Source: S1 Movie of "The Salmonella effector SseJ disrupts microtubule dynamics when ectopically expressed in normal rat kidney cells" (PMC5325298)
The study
The authors express SseJ, a protein that Salmonella secretes into the host cytoplasm, in normal rat kidney (NRK) cells from a cadmium-inducible promoter, and examine organelles and the cytoskeleton.

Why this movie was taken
To compare live microtubule plus ends in control cells and cells expressing SseJ. Cells were transfected with GFP-CLIP-170 or EB3-tdTomato, both of which bind growing microtubule ends, and imaged 24 h later on a spinning disc confocal microscope. The caption names both markers; the frames seen do not say which is shown, or whether both appear in turn. Signal is white on black. Two panels: left labelled "ΔsseJ", right labelled "Control". The caption describes only control (WT) and SseJ-expressing NRK cells, so the left label probably means SseJ-expressing, not a deletion; this is unsure. Acquired at 1 frame per second (200 ms exposure, 800 ms delay); 151 frames in the file, with no printed clock or scale bar.

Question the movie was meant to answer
How is the plus-end marker distributed, and how does it behave over time, in each of the two cells?

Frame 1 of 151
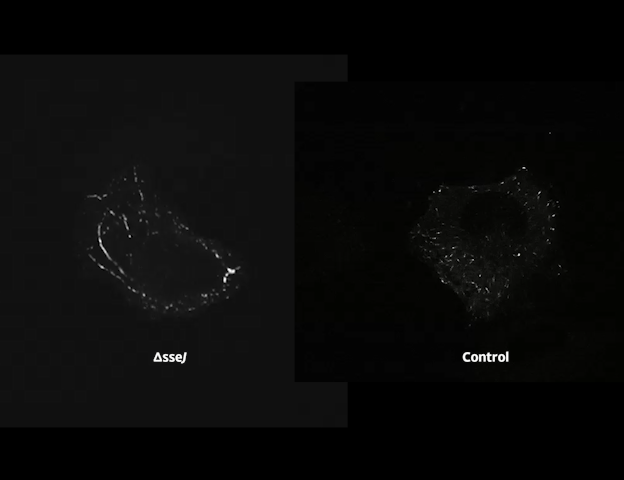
Microtubules in these NRK cells normally grow by adding GTP-tubulin at their plus ends. In other work, EB proteins such as EB3 recognise the newly added lattice, and CLIP-170 is recruited largely through EBs and tyrosinated tubulin tails. Binding is brief and the preferred sites mature behind the tip, so a growing end carries a short comet that disappears when growth stops. The experiment asks whether SseJ, a lipid-modifying effector (deacylase/acyltransferase) known to bind active RhoA, alters this pattern.

The control cell holds a dispersed population of plus ends: short, separate comets fill the cytoplasm, densest on one side of the nucleus, and others lie near the cell margin. The dark oval is the nucleus, which microtubules do not enter. This fits many independently growing microtubules, though one frame cannot show growth.

In the other cell, probably the SseJ-expressing one, the marker coats long, curved stretches, presumably microtubule sides or bundles, with puncta ringing a large dark central region and a bright cluster at one end. The marker is therefore not confined to short tips. SseJ might stabilise or bundle microtubules, but marker overexpression can also cause lattice coating and bundling, so the coming frames must show whether these structures move.

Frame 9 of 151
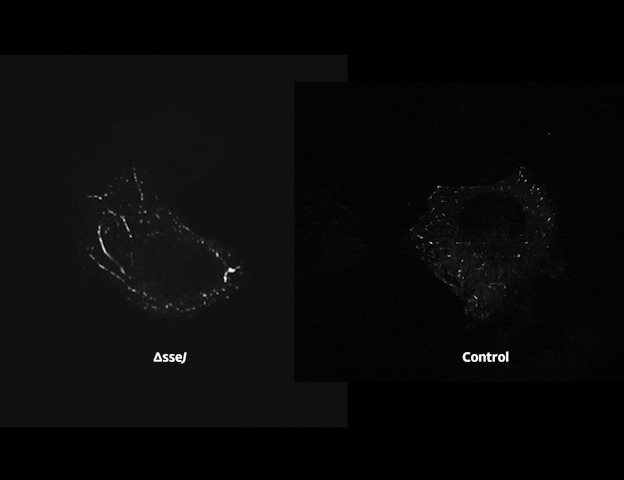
In the control cell, microtubule plus ends grow outward and turn over within seconds. Comets that can be followed for at least five seconds mostly travel away from the cytoplasm below the nucleus toward the margin, at about a fiftieth of the nucleus's width per second, and by eight seconds few of those beside the nucleus sit where they began. Growing tips explain this, with the marker binding fresh lattice in front and leaving the older lattice behind. In other mammalian cells, tips typically grow a few tenths of a micrometre per second, which would fit if this nucleus is about 15 micrometres wide. One bright spot below the nucleus stays put but lies to one side of the region the comets leave, so it is probably a static aggregate and not the centrosome. The number of comets hardly changes.

In the presumed SseJ cell, the long stretches, the bright end cluster and even the single puncta hold their places, and the puncta only jitter. The marked structures therefore look like persistent, perhaps stabilised or bundled, microtubules with marker patches on or near them, and not advancing tips. Marker molecules could still be exchanging on them unseen, and overexpression remains a possible cause.

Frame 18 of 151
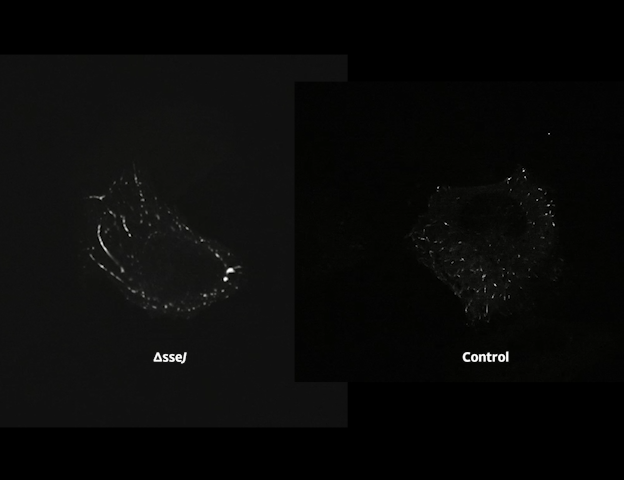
Microtubules in the control cell keep growing outward as a constantly renewed population: over these nine seconds the comets are displaced or replaced in almost every part of the cytoplasm. In the tapering lobe below the nucleus, many comets lie lengthwise, and most of those that can be followed advance toward the lobe tip, so microtubules grow outward along its axis. Traced backward, the paths across the cell meet close to the lower side of the nucleus, where the organising centre probably sits; the fixed spot lies well to one side of that point, so it is unlikely to be the centrosome. Comets in the lobe and along the right margin look brighter while the nuclear outline and the fixed spot fade. A small focus shift toward the cell's underside could explain this, so it is not evidence of more growth.

In the presumed SseJ cell, the long curved stretches persist with only small changes in their ends and continuity, but the hook-shaped end cluster thins where its lower arm joins it and begins to break into two spots. The marked structures are thus long-lived but not frozen; marker loss or slight bundle movement could reshape them without tip growth.

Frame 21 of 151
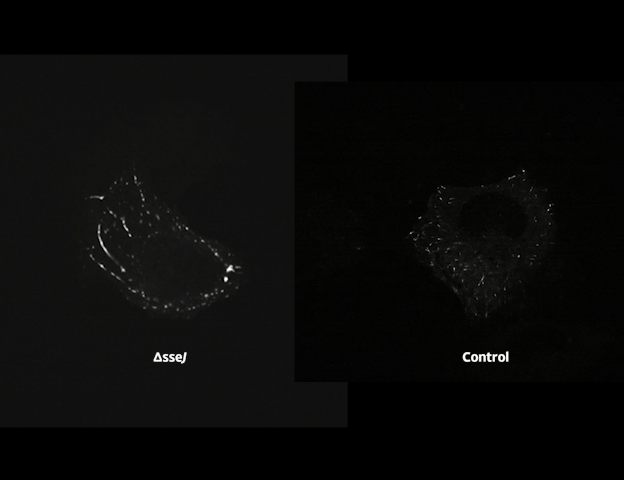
Individual microtubule ends in the control cell are still growing, but the larger change over these three seconds is in which layer of the cell is imaged. Most comets shift or are replaced from one second to the next. Along the upper margin, short comets advance toward the corner protrusion in small steps, consistent with microtubules extending along the cell edge.

Meanwhile the nuclear outline sharpens while comets in the tapering lobe and along the right margin dim. A fixed speck outside the cell disappears too, so a focal shift, probably upward, explains this better than a sudden loss of growing ends. It also supports my earlier reading that the lobe's brightening was a focus effect.

The presumed SseJ cell keeps its long marked stretches and ring of puncta in place, while the lower arm of the end cluster finishes separating from the rest. Three seconds is enough for comet turnover in the control, so these structures do not behave like ordinary growing tips. Whether SseJ or marker overexpression causes this remains open.

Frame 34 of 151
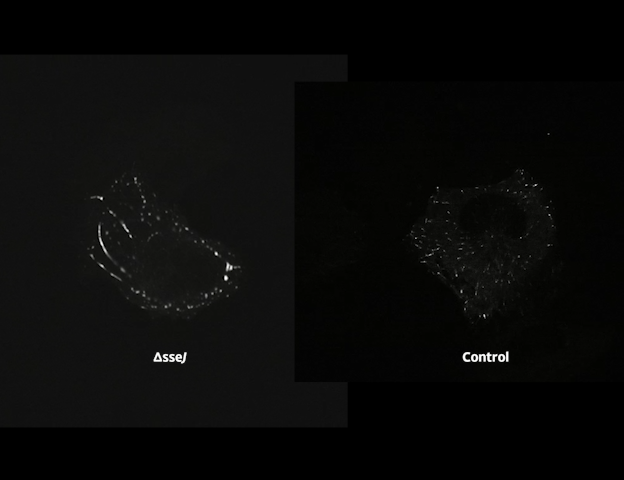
Microtubules in the control cell continue to grow at many separate ends, and growth is clearly radial. Comets are replaced throughout these 13 seconds, and about four in five of those that can be followed move outward: those beside the nucleus toward the nearby side margin, those in the lobe toward its tip. Their paths, and the faint streaks fanning out below the nucleus, converge close to its lower side, so the centrosome or another perinuclear organising centre probably lies there, away from the fixed spot. More comets appear near the upper corner and lobe tip, but changing focus may contribute.

In the presumed SseJ cell, the marked structures shift slightly while staying in the same region. The longest curved stretch persists; the neighbouring stretch swings its upper end into line with a shorter segment, probably because a microtubule or bundle bends or slides; and the lower one becomes more broken. A thin marked process that projected beyond the cell's upper tip fades from view, through marker loss, retraction or focus. Bending, together with marker binding and unbinding, explains this better than tip growth. No outward stream of comets is evident.

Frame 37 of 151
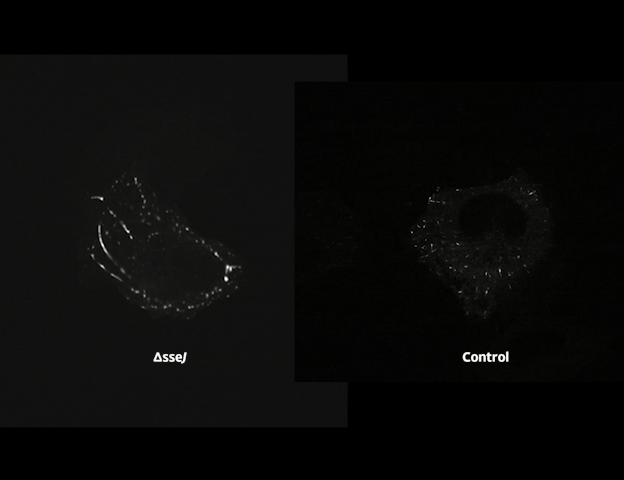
Growing microtubule ends in the control cell still turn over from second to second and still run outward, but much of the change again comes from the layer being imaged. The nucleus becomes a sharper void while comets fade along the right margin and at the lobe tip, and the speck outside the cell disappears, as it did around frame 21. A focal plane rising off the glass would lose thin peripheral regions first, so the extra comets I noted at the upper corner and lobe tip were probably a focus effect. Between nucleus and lobe, comets remain plentiful and many point down toward the lobe. A short row near the upper left corner looks fixed as a whole, but its members advance toward the side margin, so it is probably a file of successive tips sharing one path.

The presumed SseJ cell keeps its curved stretches and puncta almost unchanged, with only slight flicker in the end cluster. This extends the evidence for persistent marker binding, but does not separate SseJ from overexpression as its cause.

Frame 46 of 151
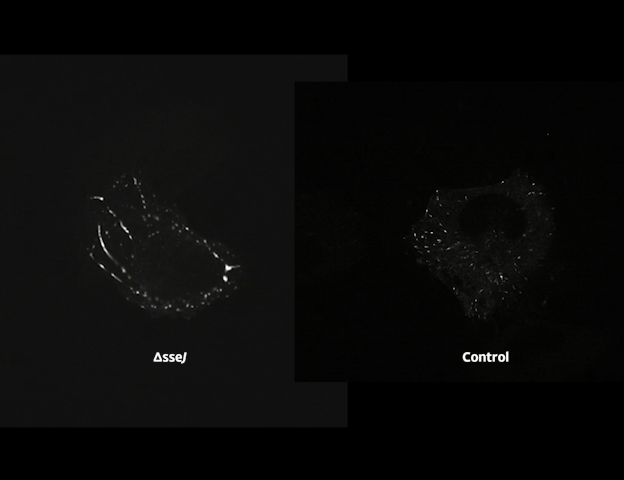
Microtubule ends in the control cell keep growing outward and being replaced over these nine seconds. The short row near the upper left corner breaks up within about two seconds as its tips reach the margin, and by the end different comets lie along that side. Comets at the lobe tip brighten as the nuclear outline softens and the outside speck returns, then partly fade again, so the focal plane is drifting back and forth and this is no burst of growth. A brighter group appears at the base of the lobe toward the end, perhaps several tips crossing on their way into the lobe.

In the presumed SseJ cell, the long curved stretches outlast this whole turnover in nearly the same places. The upper part of the end cluster consolidates slightly into a branched spot, while a faint arc over the dark central region breaks into dots. Marker exchange on long-lived microtubules remains the simplest reading; no comet clearly advances.

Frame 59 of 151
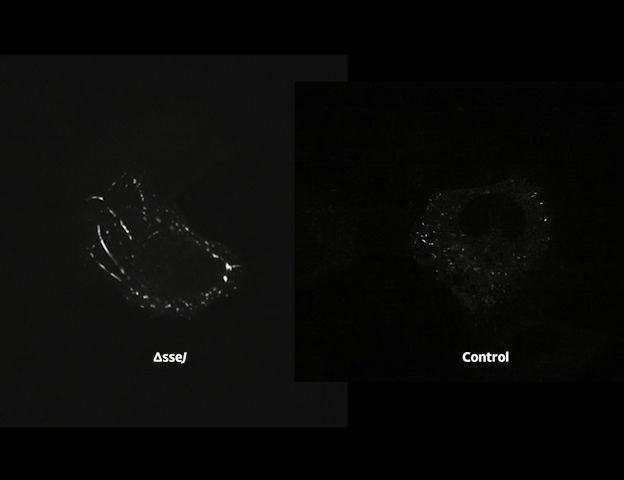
Microtubule ends in the control cell keep growing and being replaced over these 13 seconds. Beside the left cell margin, several comets now curve or lie along the edge instead of pointing at it, probably because growing microtubules bend when they reach the cortex. The bright group at the lobe base outlasts many neighbouring comets for about 11 seconds, changing shape and edging slightly toward the lobe. It then fades as the nuclear outline sharpens, the lobe dims and the outside speck vanishes, so the focal plane has probably risen away from it. Repeated tip passage through a shared corridor remains plausible. Small rounded voids near the lobe base are probably vesicles or vacuoles that exclude the marker.

In the presumed SseJ cell, the long stretches persist, but puncta along the lower margin begin to coalesce: two pairs that had been separate each draw together into one spot. CLIP-170 in excess forms patches that fuse and split like liquid condensates, alongside microtubule bundles (PMC8664194), so some puncta may be such patches and not microtubule ends; two beads overlapping along one microtubule could look the same. The arc over the dark region becomes more line-like again, so its gaps are reversible, though focus could contribute.

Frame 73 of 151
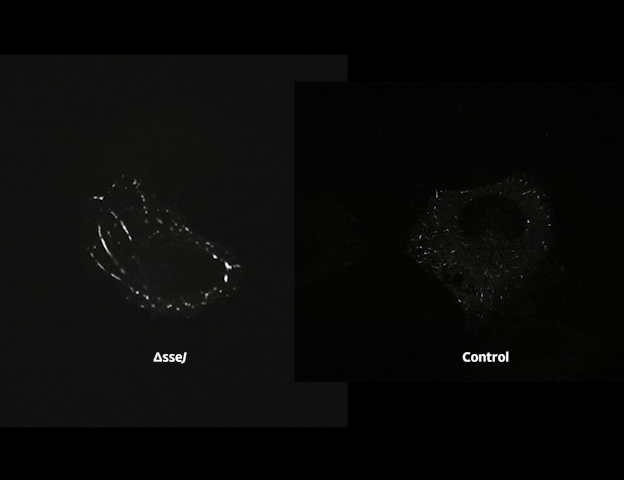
Microtubule ends in the control cell keep growing, and the paths they follow near the margin prove short-lived. For about five seconds comets curve or line up along the left side margin, but by the end a dense set of short, roughly parallel comets points at that edge. New tips are therefore probably arriving from the cell interior, while the earlier edge-following ones have stopped, shrunk or left the plane; the outer cytoplasm also brightens in the last frame as the focal plane drops back, which makes the new set look denser. A brief bright group near the lobe base disperses within a few seconds, as expected if several tips crossed there. The rounded voids stay in place, so the cytoplasm itself is not streaming.

In the presumed SseJ cell, the faint outer tail of the short arc at the upper left end fades within about seven seconds and leaves two joined spots, by either marker loss or shortening of the microtubule. Along the lower margin, several neighbouring puncta draw into a short line. The other long stretches and the end cluster persist, so stability is not uniform across the marked structures.

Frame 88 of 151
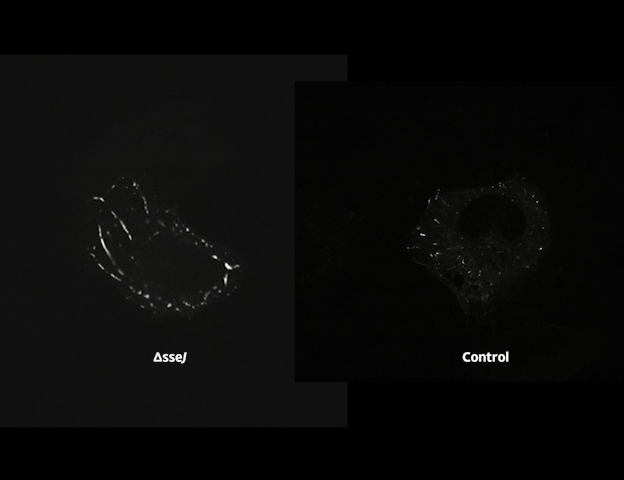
Microtubule ends in the control cell go on growing, and the supply to the left margin is renewed again. The dense set of short comets there gives way within a few seconds to other spots and edge-lying comets. By the end, fewer but brighter, longer streaks lie just inside that margin, several pointing at it. Longer comets can mean faster growth, but comets that can be followed advance no faster than in the preceding interval, so focus or tips closely following one another is the likelier cause. A group of comets gathers at the lobe base about eight seconds in and is still populated at the end, although its individual members change, which supports a shared corridor for successive tips.

In the presumed SseJ cell, the long stretches keep their positions. The two spots at the upper left join again into a short curved stub, so marker coverage there is reversible; regrowth or focus remains possible. The detached lower arm of the end cluster stretches into a thin rod, and the short line of puncta on the lower margin becomes more continuous, again without an advancing comet.

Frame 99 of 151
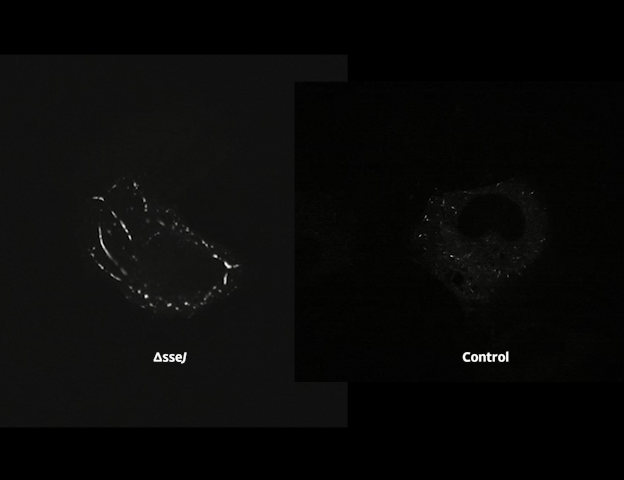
Microtubule ends in the control cell keep turning over. The long, bright comets just inside the left margin are gone or replaced within about two seconds, so they were a passing set of tips. Comets line up for a few seconds along the upper edge near its corner, as expected if microtubules follow the cortex there. Later, a bright comet and then a loose row appear between the nucleus and the rounded voids, probably new tips crossing that region, and few remain by the end. The lobe-base group thins too, but the nucleus sharpens and the lobe fades, so a rising focal plane probably contributes.

In the presumed SseJ cell, the long stretches, the hooked upper-left stub and the separate pieces of the end cluster stay put. On the lower margin, the short line of puncta draws in toward one compact, brighter spot, while a curved stretch nearer the end cluster breaks into dots. Opposite changes within one cell favour local redistribution of the marker, by exchange or by merging of patches, over a uniform focus change.

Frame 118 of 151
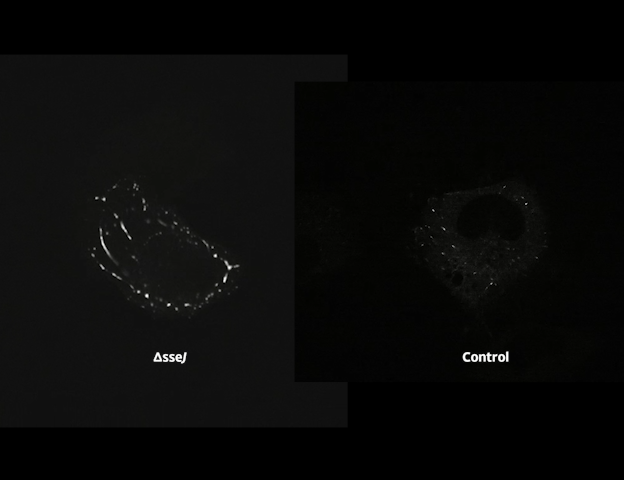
Microtubule ends in the control cell keep growing, and for several seconds they concentrate along two routes. Comets line up along the upper cortex, briefly form one bright streak about 13 seconds in, then mostly fade. At the lobe base, a small group condenses into a bright, elongated patch, shifts only slightly toward the lobe over several seconds, and is dimmer by the end. Several tips following or crossing the same path probably explain this, since a single growing tip would normally travel farther. By the end, comets are sparser, with a few short, similarly slanted streaks beside the nucleus. The unbound marker in the cytoplasm beside the nucleus stays as bright as before, so loss of peripheral tips from the focal plane is a likelier cause than bleaching.

In the presumed SseJ cell, the long tracks remain, but marker coverage changes. The upper-left hook splits into two spots and the stretch below it gains a gap, while the lower arm of the end cluster stays close to its branch point without rejoining it. On the lower margin, the former line of puncta rounds up into a single bright spot, much brighter than its parts had been, as expected of coalescing marker patches or of marker sliding together on one microtubule. These opposite changes again favour local rearrangement on persistent structures over tip growth, with SseJ or overexpression still possible causes.

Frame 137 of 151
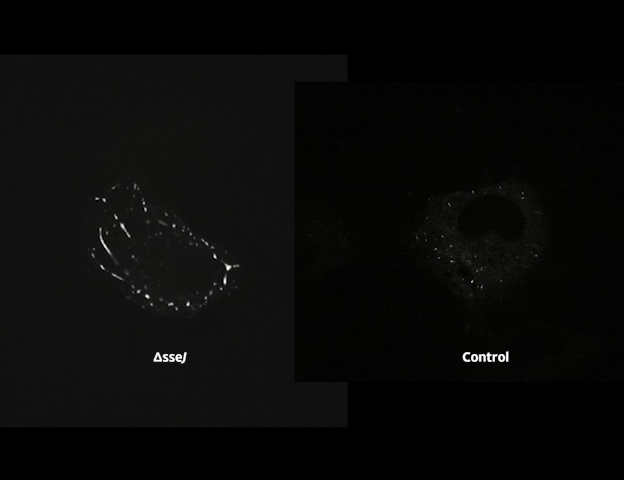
Microtubule ends in the control cell keep growing outward, but they stay sparse in the imaged layer. About four seconds in, small comets roughly double in number, including a short row near the upper left corner that breaks up about as fast as it formed, and within a further four seconds most are gone again. Marker in the cytoplasm beside the nucleus does not dim while the lobe fades further, so a focal plane still high in the cell explains the sparseness better than bleaching, though fewer growing tips cannot be excluded. Comets near the left margin mostly lie pointing at it before thinning. The bright patch at the lobe base disperses, and a new group gathers in the final seconds closer to the rounded voids. The shared corridor I proposed is thus probably a broad zone crossed by many tips, not one fixed track.

In the presumed SseJ cell, the long stretches, the ring of puncta and the pieces of the end cluster hold their places through this turnover, and the spots formed by merging on the lower margin stay bright and compact. This again suggests persistent marker-coated microtubules and marker patches, but does not identify the cause.

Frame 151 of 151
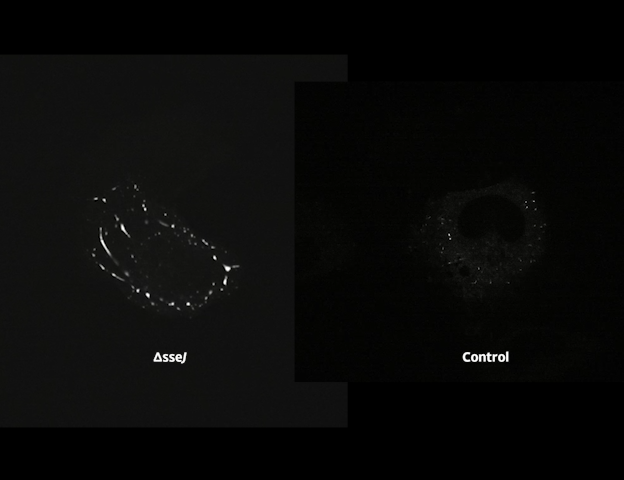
Microtubule ends in the control cell keep growing and being replaced to the end. The group at the lobe base is bright for about two seconds, thins, and gives way around nine seconds in to many comets spread over the lobe base and left margin. These thin in turn, leaving a close pair beside the nucleus and a cluster near the upper right margin. Because the lobe fades and the voids sharpen at the end, a rising focal plane probably explains part of this last redistribution.

In the presumed SseJ cell, the long stretches and ring of puncta last to the final frame, and the lower arm of the end cluster remains separate from its branch point. Over 150 seconds, the control marker follows short-lived tips growing outward from beside the nucleus, while here it stays on lasting structures, probably stabilised or bundled microtubules together with puncta that slowly merge. With one cell of each kind, an uncertain label and unknown marker levels, the movie cannot show that SseJ causes this.

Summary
Microtubules grow by adding GTP-tubulin at their plus ends, and CLIP-170 and EB3 bind fresh ends briefly, so each growing tip carries a short comet. The control cell behaves this way throughout. Its comets travel outward at about a fiftieth of the nucleus's width per second: of some 600 that could be followed for at least five seconds, about 84% move away from a point at the indented lower side of the nucleus, about 2% move toward it, and the rest run along the margin or across the radial paths. The centrosome or another organising centre probably lies there. Groups at the left margin and lobe base form and disperse within seconds, probably as successive tips pass. About a third as many bright comets are visible at 150 s as at 0 s. Marker beside the nucleus does not dim while the lobe and margins fade, so a rising focal plane explains this better than bleaching.

In the presumed SseJ cell, the marker coats long curved stretches and puncta around a dark central region. The long stretches persist for 150 s, with some bending and changing gaps. The end cluster loses its connection to its lower arm by about 19 s and does not regain it, the upper-left hook splits, and puncta on the lower margin merge into fewer, brighter spots. Lasting, perhaps bundled, microtubules with marker exchanging on them and marker patches coalescing beside or on them is the likeliest reading.

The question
The movie largely answers the question for these two cells. In the control, short comets fill the cytoplasm, grow outward from beside the nucleus and are replaced within seconds: after 8 s almost nothing of the pattern remains (frames 1 to 9). In the presumed SseJ cell, long stretches and puncta keep their places, most of the pattern survives 8 s, and the tracking that finds hundreds of outward comets in the control finds essentially none (frames 1, 21, 59, 99 and 151). Absolute speed is not established, because there is no scale bar, nor is comet lifetime, because comets leave the focal plane. Followed comets are somewhat slower late in the movie, but fewer and dimmer ones can be followed then, so this is not reliable. The movie does not show that SseJ causes the difference: there is one cell of each kind, the left label is ambiguous, and marker identity and expression levels are unknown.

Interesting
1. Puncta in the presumed SseJ cell coalesce: two pairs on the lower margin merge between frames 46 and 59, and a line of puncta there contracts into one bright spot by about frame 121. CLIP-170 in excess makes patches that fuse and split like liquid condensates, as well as microtubule bundles (PMC8664194), so a high marker level could produce much of this pattern without SseJ. I am moderately sure of the merging but not of its cause. FRAP, a tubulin label and cells matched for marker level would decide.

2. The same cell's marked structures follow its periphery and curve around the dark region, with no evident radial array, unlike the control. Microtubules may have detached from, or no longer depend on, the centrosome. My confidence is low, since only marker-coated structures are visible. Staining tubulin, γ-tubulin and acetylated tubulin, then regrowth after nocodazole, at matched marker levels, would test this.

3. The control nucleus is notched on its lower side; the notch is faint at the start and clear by frame 99 as focus rises. Comet paths converge close to this notch, so the centrosome, perhaps with the Golgi, probably occupies it; the bright fixed spot seen early lies off to one side and is probably an aggregate. My confidence is moderate. Labelled γ-tubulin and Golgi in z-stacks would confirm it.

